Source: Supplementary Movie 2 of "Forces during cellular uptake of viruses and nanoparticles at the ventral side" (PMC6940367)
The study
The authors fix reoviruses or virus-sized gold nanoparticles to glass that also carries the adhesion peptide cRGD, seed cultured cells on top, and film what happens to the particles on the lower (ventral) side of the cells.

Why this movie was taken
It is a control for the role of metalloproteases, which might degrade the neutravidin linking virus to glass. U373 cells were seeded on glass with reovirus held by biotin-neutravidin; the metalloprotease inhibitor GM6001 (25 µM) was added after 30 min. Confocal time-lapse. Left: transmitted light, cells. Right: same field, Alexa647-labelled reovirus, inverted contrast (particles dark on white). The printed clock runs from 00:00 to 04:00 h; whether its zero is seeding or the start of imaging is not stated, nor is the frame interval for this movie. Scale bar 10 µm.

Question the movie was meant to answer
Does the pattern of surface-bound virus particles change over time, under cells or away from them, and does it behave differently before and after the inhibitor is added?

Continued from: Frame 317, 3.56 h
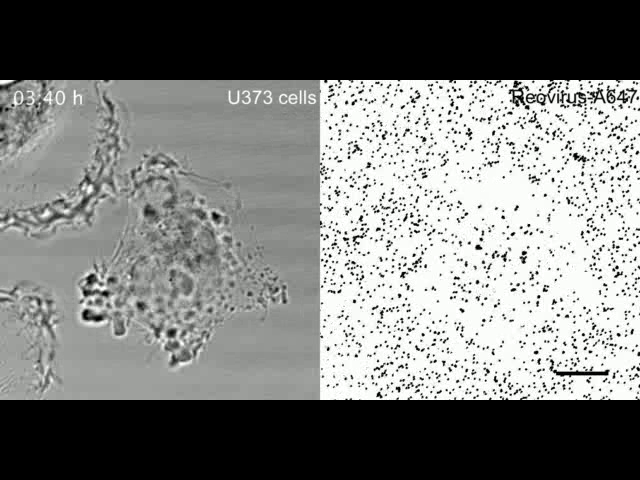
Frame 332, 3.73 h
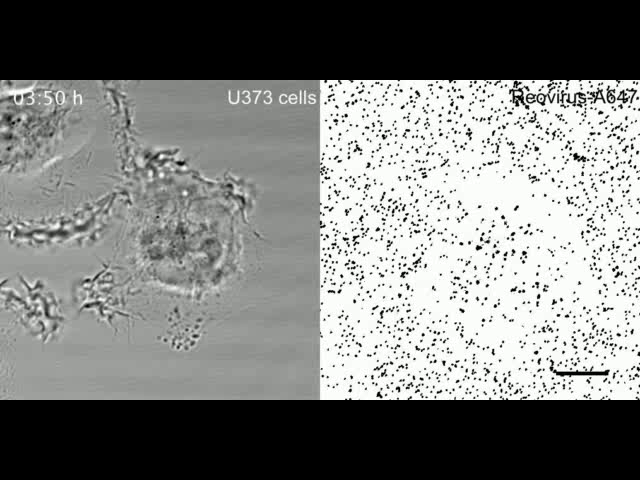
The U373 cell contracts sharply under GM6001. Its bottom tip has collapsed to an isolated patch of beads, the lower-right anchor has vanished, and the body has pulled up behind a rounded margin. Adhesions there probably yielded to actomyosin tension. Meanwhile the cell raises a new spiky corner at its upper right, and its top now meets the neighbour's lamella. At the lower left, branched spikes joined to the body by fine fibres replace the dark knobs, so those may have been defocused protrusions rather than blebs.

Reovirus stays sparse on the glass exposed on the right, again favouring real removal. The central spots look crisper and more numerous, so the apparent merging ten minutes ago was probably at least partly defocus. A few now lie just beyond the contracted lower margin and probably remain on the glass, not inside the cell, though thin membrane could still cover them. Uptake of others remains possible. Beneath the neighbour the pattern remains partly rearranged, with about three quarters of its 02:50 spots in place, whereas the distant field is almost unchanged.

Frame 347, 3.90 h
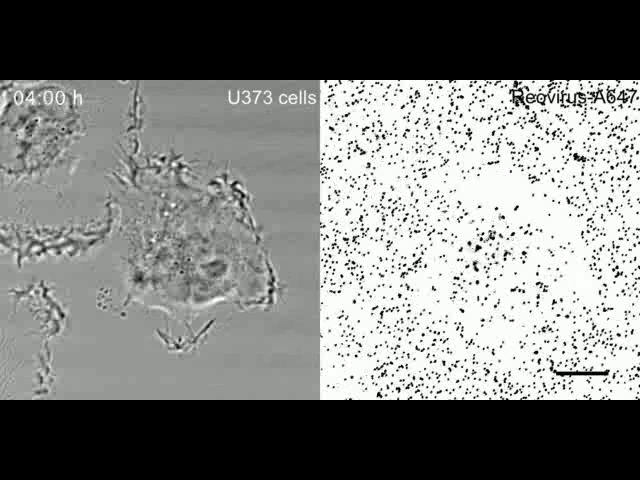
The U373 cell swings back to protrusion under GM6001, re-covering its right side within ten minutes. The contracted right margin is now a long, ruffled edge running to a rebuilt lower-right corner, with thin lamella behind it. Actin assembly probably drove this, while the smooth, concave lower margin suggests tension. The lower-left spikes have shrunk to a bead patch, whereas the bottom beads have become a V of spikes. This corrects my view that adhesions there had yielded: some probably survived and supported regrowth.

Reovirus remains depleted beneath the returning right lamella. The central spots sit closer together and some look blurred, while distant particles stay crisp. Some may therefore have left the glass plane through aggregation or uptake, although compression could blur them too.

At the last clock time, only about 44% of the spots first covered by the cell still hold their places, against about 90% far away. Displacement was already under way before GM6001 and went on for more than three hours in it, so metalloprotease activity appears dispensable for its continuation. Moved spots show only a slight inward bias between images, so dragging is plausible but not shown, and uptake and other proteases are not excluded. The pre-drug period is too short to judge whether the drug slowed the process.

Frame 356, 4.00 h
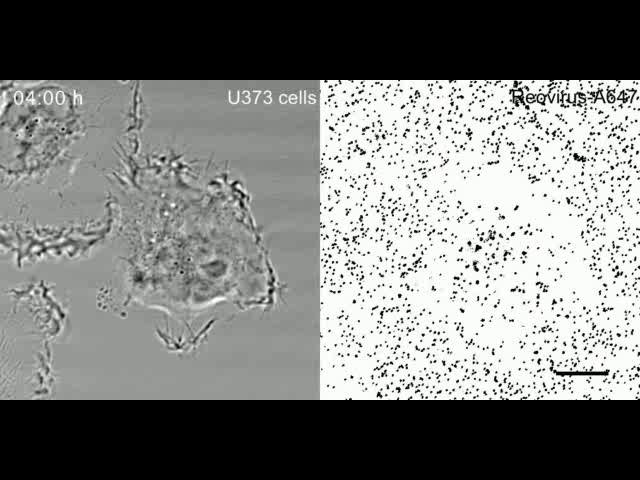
The U373 cell and the reovirus have not advanced: the printed clock is still at 04:00 and edge and particles keep their positions, so this adds no evidence about the pace of clearing under GM6001.

The sharper rendering does show the margin better. Fine, filopodium-like spikes fan out from the ruffles at the top and upper right, so the cell probably still has actin-driven protrusion there after more than three hours of drug. Faint fibres appear to link the V of spikes below to the body, which supports surviving adhesions rather than cast-off membrane.

Most central reovirus spots now look crisp, some as irregular clumps, so the blurring I noted was at least partly compression and is weak evidence for particles leaving the glass plane. The final pattern is a depleted arc beneath the upper-right and right lamella and a separate hole at the lower left, around central clumps. Loss at the margin with retention at the centre is what inward dragging without metalloproteases would leave, but it does not exclude uptake.

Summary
The U373 cell grips cRGD through integrins and, as in other spreading cells, probably pushes with actin polymerisation and pulls with actomyosin. Reovirus virions can themselves bind β1 integrins (PMC8041799), so the same forces may load the tethered particles. At 00:00 the cell is rounded, with a ruffled margin, and virus is already about a third sparser beneath it than outside. By 00:20, before GM6001, about 30% of the spots under the cell have left their places, against 10% far away. Displacement continues in the drug. Virus thins first behind the upper-right margin, mainly between 00:20 and 01:30, and later under the lower-left corner, mainly between 02:20 and 02:40. From about 02:20 the cell repeatedly withdraws and rebuilds its corners. Exposed glass stays virus-poor, so particles were probably removed rather than hidden. By 04:00 a depleted arc and a lower-left hole surround central clumps, and a neighbour has displaced virus too. Inward dragging is plausible, but uptake is not excluded.

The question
The movie answers this largely. The pattern changes under the cells and not away from them: of the spots first covered, 70% hold their sites at 00:20, 60% at 00:40, 54% at 01:00 and 44% at 04:00, while about 90% do in the distant field, so tether failure or bleaching is unlikely. Displacement is present before the drug, about a quarter of covered spots per ten minutes, and after it, about 11 to 21%. It therefore does not depend on inhibitor-sensitive metalloproteases to continue. Whether GM6001 slowed it cannot be judged: only 00:00, 00:10 and 00:20 precede the drug, the loosest particles may go first, and the cell was changing shape. There is no untreated U373 match, although untreated HeLa cells in a companion movie also displace most virus beneath them within 75 minutes. Enzyme inhibition was not checked, and ten-minute steps hide particle paths.

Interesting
First, displacement comes before clearing. In the first twenty minutes many spots move within the footprint while their number falls only about 9%, and holes appear later at the margin, while the centre keeps its number of spots with about half at new places. Particles may be freed from their tethers, then carried by ventral membrane. Confidence is high for the order and low for the carrier, because moved spots show only a slight inward bias. Filming actin and virus every few seconds by TIRF, with and without blebbistatin, would test this.

Second, the cell regrew corners where only beads or fibres had remained, at the lower right by 02:50 and the lower left by 03:30. Surviving adhesions may store positional memory. Confidence is moderate for the regrowth sites and low for the mechanism. The lower-left corner was also a site of virus loss, which would fit strong pulling there. Paxillin-GFP imaging with tension sensors and laser removal of the remnants would test it.

Third, by 04:00 some central virus forms irregular clumps. These could be particles dragged together on the glass or virus in endosomes. Confidence is low, because some coarse spots were present at 00:00 and focus varied. Antibody labelling of unpermeabilised cells would test exposure, provided it reaches the ventral gap; endosome markers and a dynamin inhibitor would test uptake.

